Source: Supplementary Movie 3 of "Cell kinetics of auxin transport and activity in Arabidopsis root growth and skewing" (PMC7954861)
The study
The authors use estradiol to switch on the auxin synthesis genes YUC1 and TAA1 in chosen cell types of Arabidopsis seedling roots, and track single nuclei in 3D to measure root growth and movement.

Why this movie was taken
It shows the nucleus tracking step for all lines side by side. Nuclei carry 35S:H2B-RFP (red dots appear to be the nuclei). Lines are the tracks of individual nuclei, coloured by time from blue (early) to red (late, 6 h scale); they seem to be drawn in full from the first frame. Seven panels, left to right: Con (pWOX5 line without estradiol), then estradiol-treated lines named by promoter: pWER (epidermis), pSCR (endodermis), pSHR (stele), pAPL (phloem), pWOX5 (quiescent centre), pCLE40 (columella and differentiated stele). Confocal Z-stacks, one every 8.75 min; time 0 is 20 min after estradiol. Clock at lower right, about 0 to 5 h 42 min. Scale bar 200 µm.

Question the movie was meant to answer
How do nuclei move over time and space in each root, and does this depend on where auxin synthesis is induced?

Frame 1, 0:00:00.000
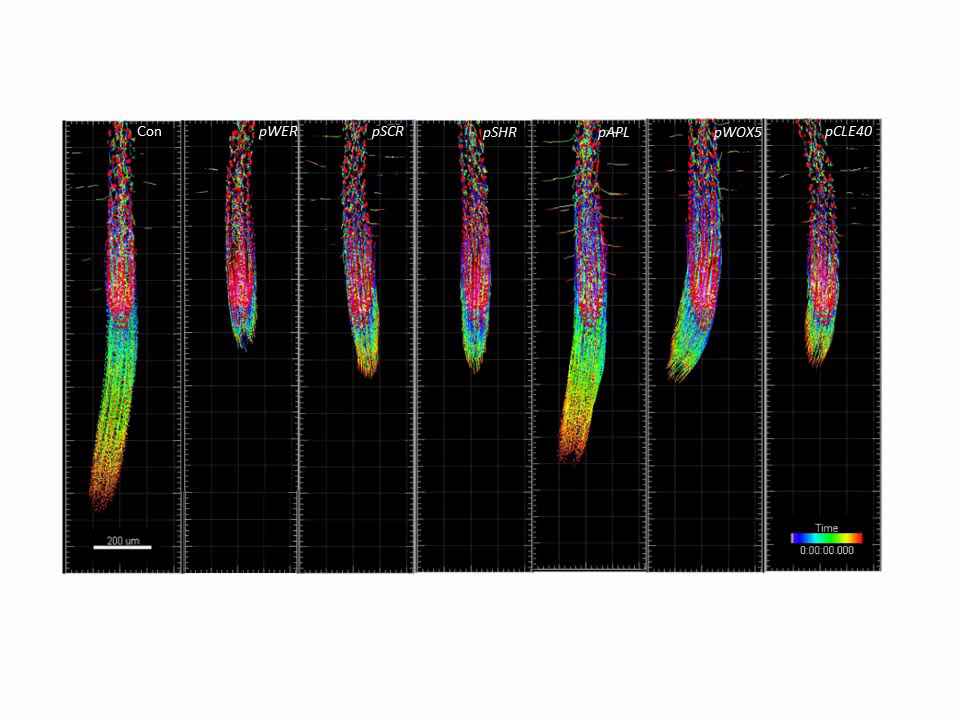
Each panel holds one Arabidopsis root tip, with H2B-RFP marking chromatin so that every nucleus reports its cell's position. Small nuclei crowd the meristem near the tip, where cells divide, and they are sparser shootward, where cells have lengthened. Root growth comes mostly from elongation: expanding cells, anchored to the mature root behind them, push the meristem and cap forward, so a meristematic nucleus is mainly carried along rather than migrating within its cell. In other work, excess auxin slows root elongation within minutes [PMC10264606]. Here estradiol induces YUC1 and TAA1, which together convert tryptophan to auxin, in different cell types, testing whether the source tissue matters once transport redistributes the hormone.

Estradiol was added only 20 minutes ago, so little new enzyme has probably accumulated, and the nuclei all sit at their starting positions. The tracks ahead of them are already drawn in full and show later travel, not present movement. They forecast that the control tip will advance roughly 680 µm, pAPL somewhat less, pWOX5, pSCR, pSHR and pCLE40 much less, and pWER least. Control, pAPL and pWOX5 paths also veer sideways. Isolated tracks pointing out from the older flanks are probably nuclei moving in root hairs.

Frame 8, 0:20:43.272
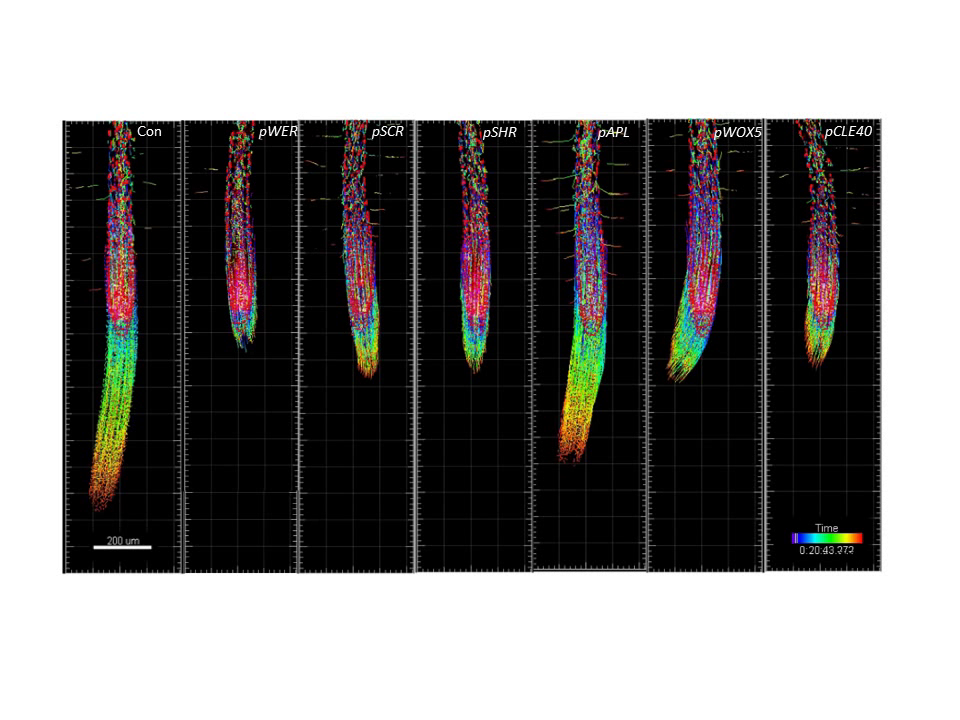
All seven roots are still elongating about 40 minutes after estradiol, so any newly made auxin has not stopped growth in any line. In control, pAPL and pWOX5, the meristem and cap nuclei move together roughly 30-40 µm into the early part of their tracks, while the oldest nuclei in view shift only about 10 µm. That gradient fits meristem cells being pushed forward by elongation spread over several hundred micrometres behind them. The pWOX5 tip has so far kept pace with the control, although its full track is much shorter, so its slowdown must come later. Estradiol has to activate its receptor, and YUC1 and TAA1 must then be transcribed and translated before auxin can accumulate and spread, which probably explains this lag.

The pSHR tip also advances nearly as far as control, about 28 µm, and pWER about 23 µm, so neither root was slow to begin with. pCLE40 gains about 15 µm and pSCR about 10 µm. The pWER tip tracks end in early-time values, either because advance there stops early or because tracking lost those nuclei.

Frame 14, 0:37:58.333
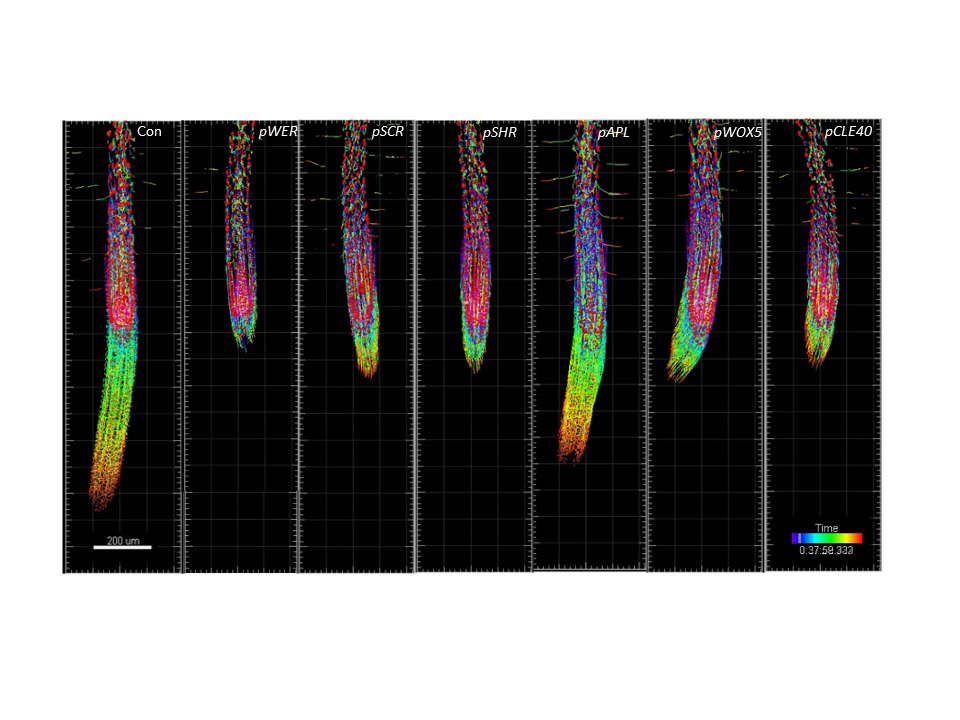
About an hour after estradiol, all the roots are still elongating, so induction has not yet visibly stopped growth in any tissue. Control meristem nuclei travel together roughly another 28 µm tipward, close to the earlier pace, and pAPL does better still at about 43 µm, or 2.5 µm/min. The oldest nuclei in view shift only about a third as far. In between, nuclei leave the early parts of their tracks behind them, as expected where cells are lengthening and pushing the meristem forward.

The pWOX5 meristem also advances about 28 µm, and its path is starting to lean sideways. If auxin made near the quiescent centre must first be carried by transport to the elongating cells, its effect there could lag, though slow enzyme build-up would look the same.

The pSHR and pSCR tips move about 24 µm, and pWER and pCLE40 about 15-17 µm. pSCR has sped up and pSHR has held its pace, whereas pWER has begun to drop behind control. pCLE40 has been at about half the control rate from the start, so a naturally slower root is possible there. In pWER, flank tracks run into later times, so the early-ending tip tracks probably mark nuclei lost to tracking.

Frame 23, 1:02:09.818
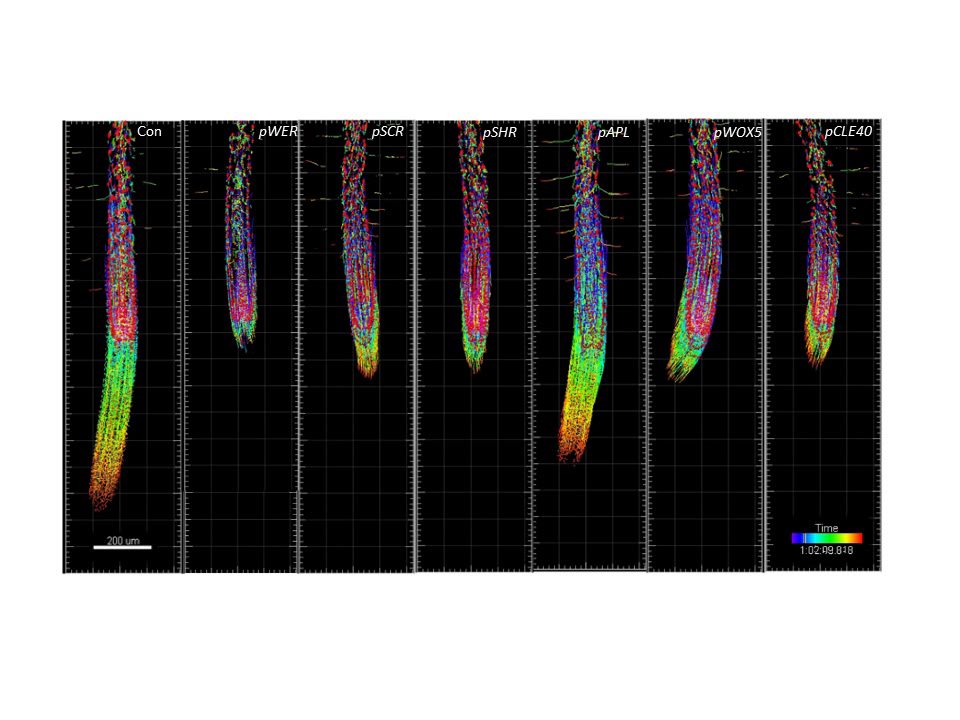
At about 80 minutes after estradiol, control and pAPL roots are still elongating strongly. The control meristem moves tipward as a block by roughly 42 µm in 24 minutes, about 1.7 µm/min and slightly faster than before, while the oldest nuclei in view shift only about 10 µm. pAPL covers about 50 µm. More than 500 µm of control track remains.

The pWOX5 meristem still nearly matches the control, at about 39 µm, and keeps leaning sideways. Only about 100 µm of its path remains for over four and a half hours, so strong slowing must be close. Auxin building up in the elongation zone would do this, but auxin itself is not imaged here.

Slowing has already begun elsewhere. The pSHR tip gains about 22 µm, which cuts its rate from about 1.4 to 0.9 µm/min, and pWER about 20 µm, down from 1.1 to 0.8 µm/min. Both roots began nearer the control rate, so this decline fits auxin restraint that develops after induction better than roots that were always slow. Epidermal auxin could act directly in cells that help set elongation. The pWER meristem nuclei also look sparser, which could be tracking loss. pSCR still advances about 28 µm, and pCLE40 about 20 µm.

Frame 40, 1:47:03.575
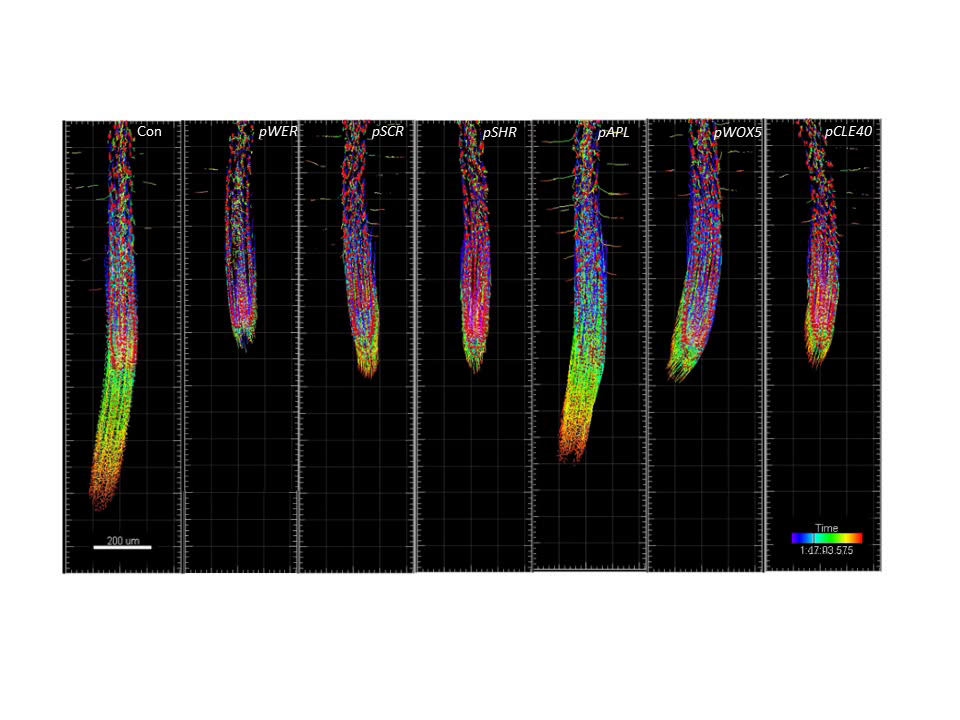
About two hours after estradiol, the control root is elongating faster than before. Its meristem moves tipward together by roughly 100 µm in 45 minutes, about 2.2 µm/min against 1.5-1.7 earlier. Nuclei thin out behind the crowded tip while the oldest tissue holds nearly still, so this thrust fits cells lengthening in between. About 480 µm of control track remains.

The pAPL root keeps advancing, about 70 µm at 1.5 µm/min, so it has eased from its early peak and now trails the control. The pWOX5 root still adds about 44 µm, but its rate has fallen from 1.6 to about 1 µm/min while the control sped up. Its slowing therefore starts in this interval. The remaining path, roughly 60 µm over nearly four hours, allows an average of only about 0.3 µm/min, consistent with auxin now restraining elongation.

Nuclei in pWER and pSHR advance about 20-25 µm, near 0.5 µm/min, less than half their starting rates. Some early-ending pWER tip tracks lie ahead of any clear nucleus, which favours tracking loss over an early stop there. pSCR gains about 32 µm and also slows, while pCLE40 gains about 23 µm. All four have lost speed since the first hour.

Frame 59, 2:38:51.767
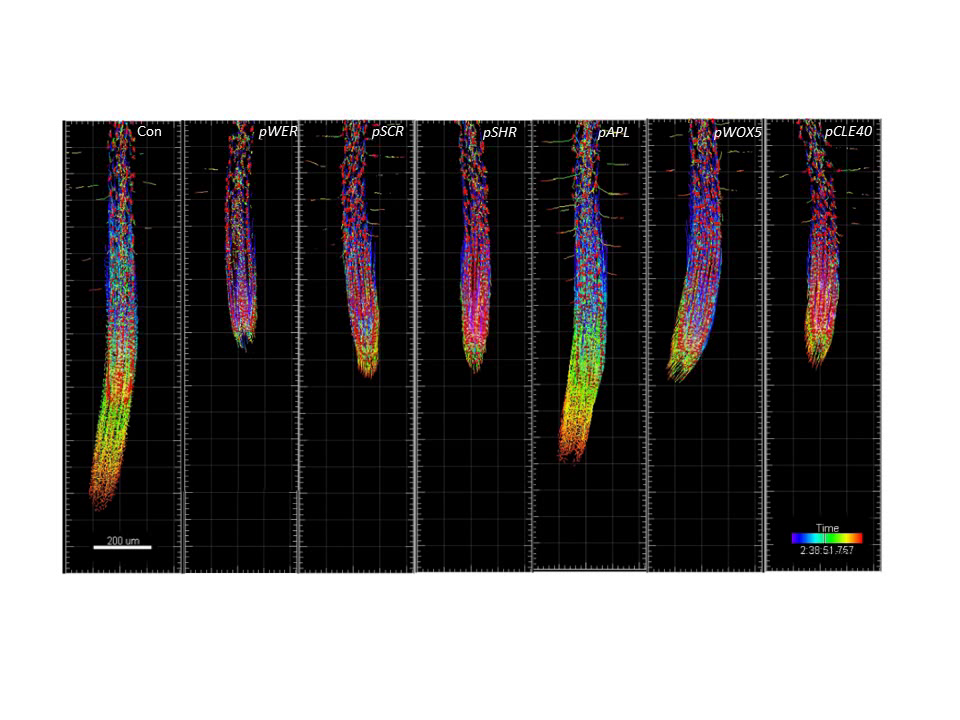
About three hours after estradiol, the control root is still being driven forward by strong elongation. Its crowded meristem nuclei travel together roughly 125 µm in 52 minutes, about 2.4 µm/min, while the oldest nuclei stay put. The stretch between them keeps lengthening and thinning out, so cells leaving the meristem are probably replacing those that finish expanding.

The pWOX5 meristem gains about 27 µm, roughly a fifth of the control's advance. Because it is the same line and kept pace at first, this is the best-matched evidence here for restraint that develops after induction. Auxin spreading from the quiescent centre into elongating cells would fit.

The other slowed roots follow the same downward course rather than standing still. pSCR gains about 25 µm, pSHR and pCLE40 about 16 µm, and pWER about 12-14 µm, all slower than in the previous interval. In pAPL, leading nuclei are hard to pick out among the tracks, but its meristem covers about 70 µm, or 1.4 µm/min, so growth continues at little more than half the control rate. Phloem-made auxin may reach elongating cells less effectively, or less may be made. A first nucleus now sits out beyond the older pSCR flank, probably in a root hair.

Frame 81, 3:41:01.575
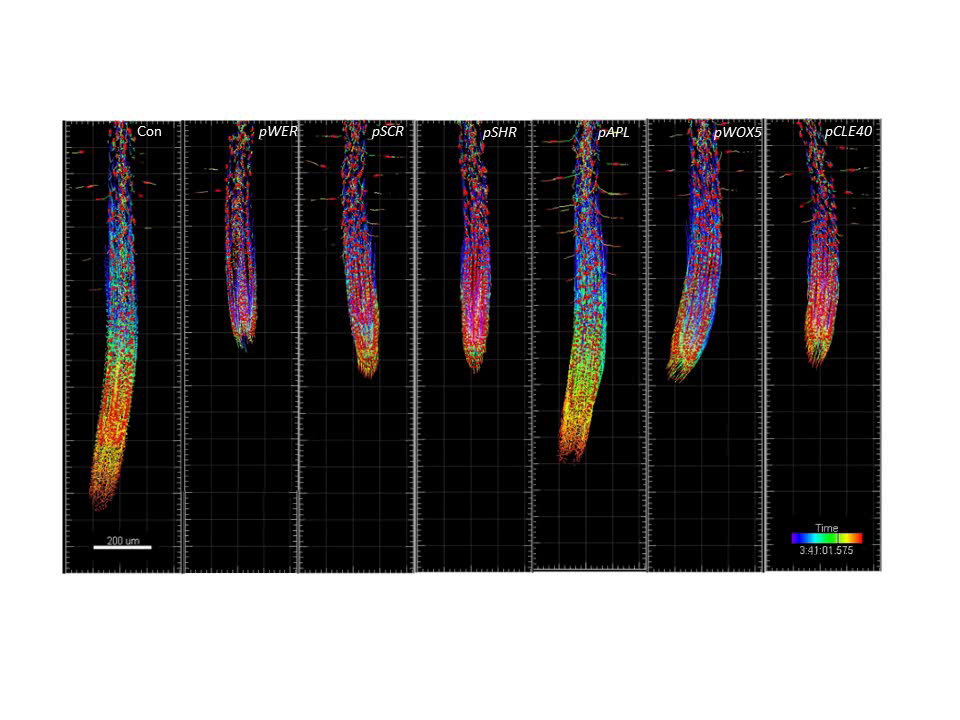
About four hours after estradiol, the control root is still elongating fast. Its meristem nuclei advance together roughly 145 µm in 62 minutes, about 2.3 µm/min, while the oldest axial nuclei hold position. Sustained thrust at this rate implies that newly recruited cells keep the elongation zone supplied. pAPL keeps growing too, about 90 µm at 1.5 µm/min, though its leading nuclei blend into the tracks here.

The pWOX5 meristem adds only about 20 µm, so its late-developing restraint deepens to about 0.3 µm/min. pSCR gains about 18 µm, pCLE40 14 µm, and pSHR and pWER about 10 µm each. All five have slowed further and none has recovered.

In the older zone, individual nuclei now sit out on some flank tracks, clearest in control and pSCR, supporting the earlier root-hair reading. In other work, the nucleus moves into a growing hair and follows its tip along actin [PMC13596882]. That would be true movement within the cell, unlike the carried meristem nuclei. Hairs also appear in slow lines, so whole-root growth and hair growth are probably separable here.

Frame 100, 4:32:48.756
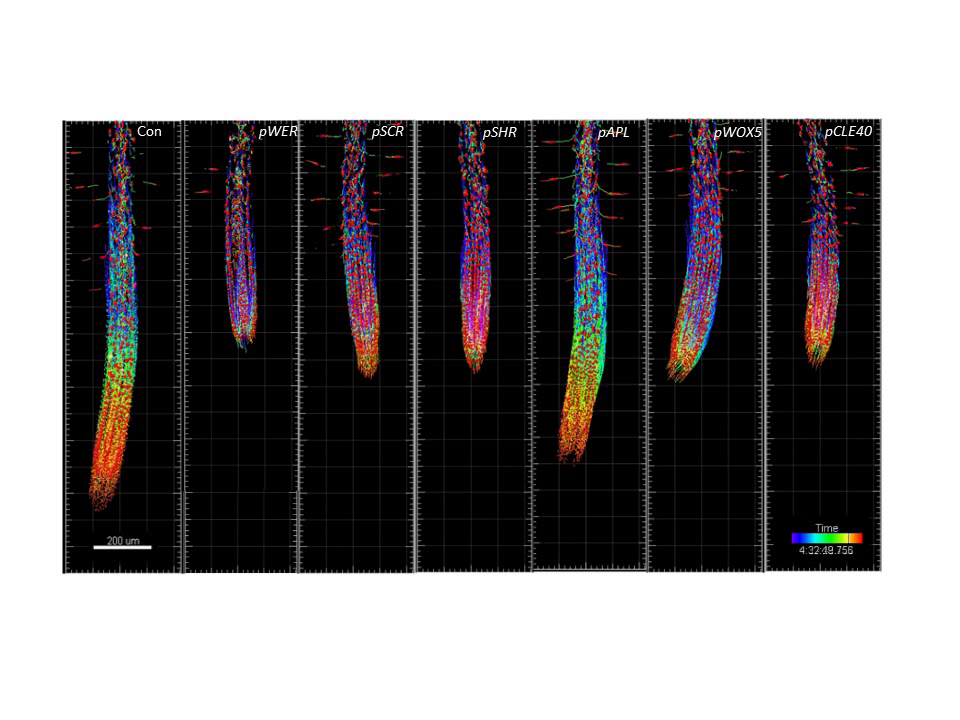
About five hours after estradiol, the control root is still elongating, now a little slower. Its crowded meristem nuclei advance together roughly 100 µm in 52 minutes, about 1.9 µm/min against 2.3-2.4 before, and leave more widely spaced nuclei behind where cells are lengthening. pAPL covers about 83 µm at 1.6 µm/min, so the gap between the two narrows. pSCR and pCLE40 each creep about 13 µm and pWOX5 about 10 µm, while pSHR gains about 6 µm and pWER almost nothing.

Hair growth continues even where the axis has nearly stopped. In pSCR and pAPL, more nuclei now lie out along the flank tracks, and the pSCR hairs begin roughly 450-500 µm from the tip, against about 800 µm in control. When elongation slows, epidermal cells can mature before the tip has been pushed far from them, which probably shortens this distance. Slowing alone may not be enough, because the restrained pWOX5 root has its nearest hair about 650 µm back. Auxin also promotes hair elongation in other work [PMC5181580], so extra auxin could contribute directly; these nuclei alone cannot separate the two.

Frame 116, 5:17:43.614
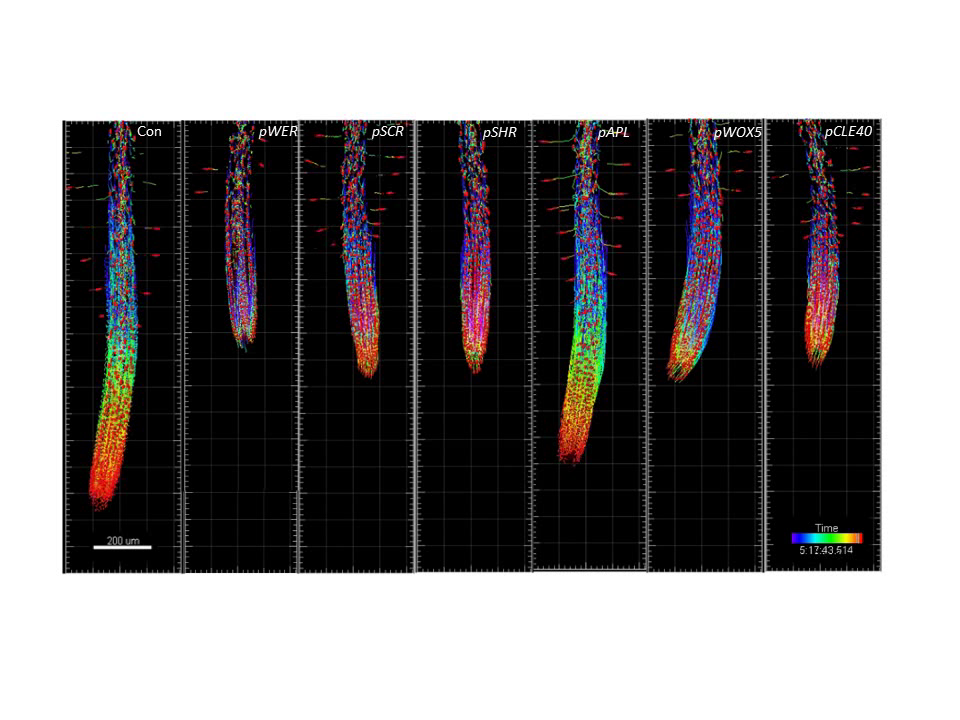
About five and a half hours after estradiol, the control root is still elongating, but its maturation front is now catching up with the tip. The control meristem nuclei advance together roughly 75 µm in 45 minutes, about 1.6 µm/min and down from a peak near 2.4, and now nearly reach the ends of their tracks. Over the same interval, new nuclei appear out on the flanks more than 200 µm closer to the starting tip position than before, so the youngest visible hairs now lie about 650 µm behind the tip instead of about 800 µm. Cells are therefore starting hairs faster than the tip moves away, as expected if a slower root lets them mature nearer to it. Hairs arise cell by cell, however, so this front moves in jumps.

pAPL covers about 72 µm, matching the control, and new hair nuclei appear further tipward there too, so phloem induction leaves both processes running. pSCR and pCLE40 still advance about 15 µm, near 0.3 µm/min and slightly faster than in the previous interval. pSHR and pWOX5 gain only about 5 µm and pWER none. Flank nuclei mark hairs in all the slowed roots except pSHR, where none is in view.

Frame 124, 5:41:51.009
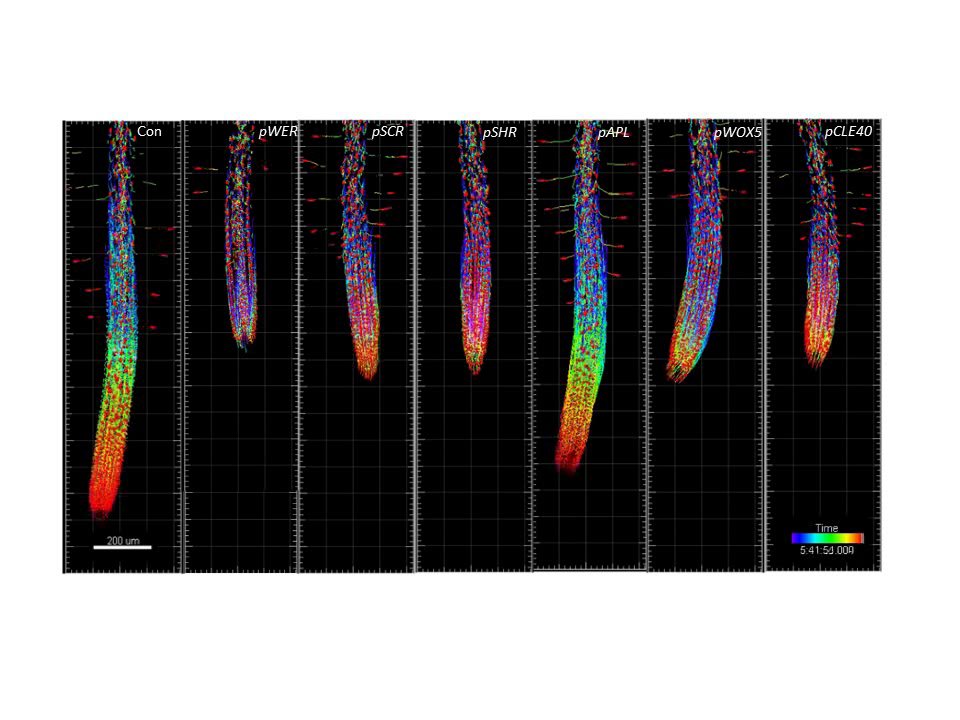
Nearly six hours after estradiol, the control and pAPL roots are still elongating at the same rate. Their meristem nuclei both advance roughly 40 µm in 24 minutes, about 1.6 µm/min, and reach the ends of their tracks. pSCR and pCLE40 still creep about 10 µm, near 0.4 µm/min, so their restraint is incomplete, whereas pWER, pSHR and pWOX5 have all but stopped.

The youngest control hair nuclei move outward roughly 40 µm, near 1.5-2 µm/min, yet barely shift along the root axis. Their cells have therefore stopped being carried forward, and the nuclei travel within the hairs, probably following the growing tips.

Overall, the outcome differs with the source tissue. pAPL's continued growth shows that estradiol alone does not stop a root, but the same pAPL root shows no rise in the auxin reporter DR5 in the paper's companion recording, so little auxin may have been made there. pWOX5 is the best-matched case because control is the same line uninduced: it starts at control pace, then slows, as if auxin spreads from the tip into elongating cells. Each line is one root, however, and the other lines have no uninduced control of their own.

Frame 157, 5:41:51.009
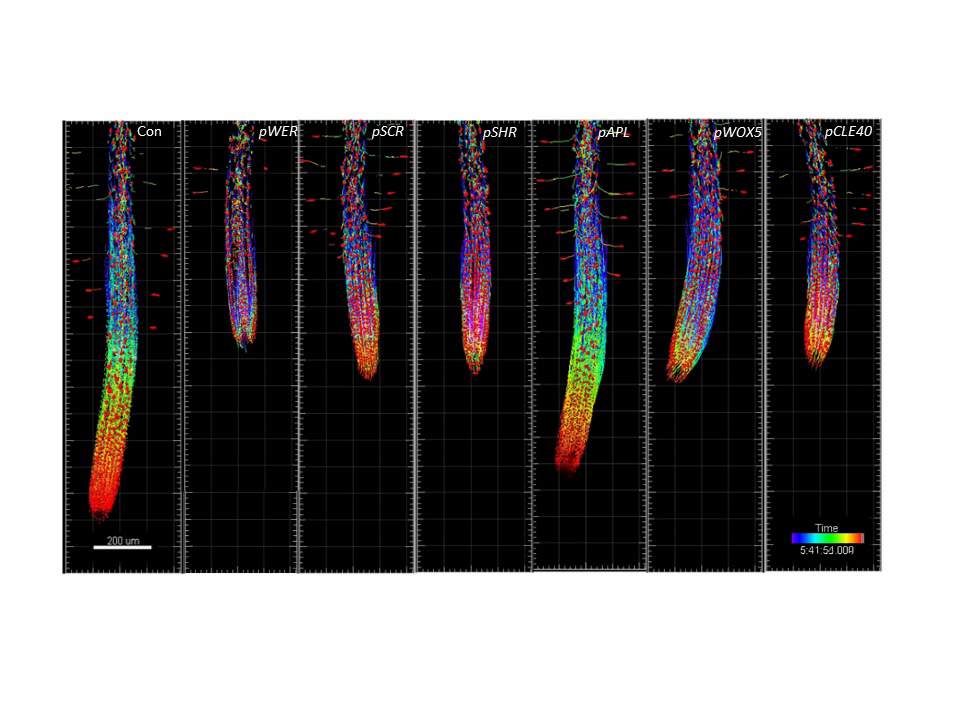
The clock stays at 5:41:51 and every nucleus holds its place, so the recording has ended on a held image. No biological time passes, and the stillness does not mean that the control and pAPL roots stopped growing.

The finished tracks do support the earlier readings. In control and pAPL, track times run in order from early, shootward, to late at the tip, as expected if elongation kept carrying the meristem onto new ground. In pSHR, early and late times overlap within the same stretch of meristem, because its tip advanced only about 140 µm in nearly six hours, mostly in the first two, so the meristem ended partly on top of its starting position. Control and pAPL also end up leaning the same way as pWOX5, so the sideways drift is not specific to auxin made near the quiescent centre. Whether the restrained roots would recover later, for example once auxin is broken down or conjugated, lies beyond this movie.

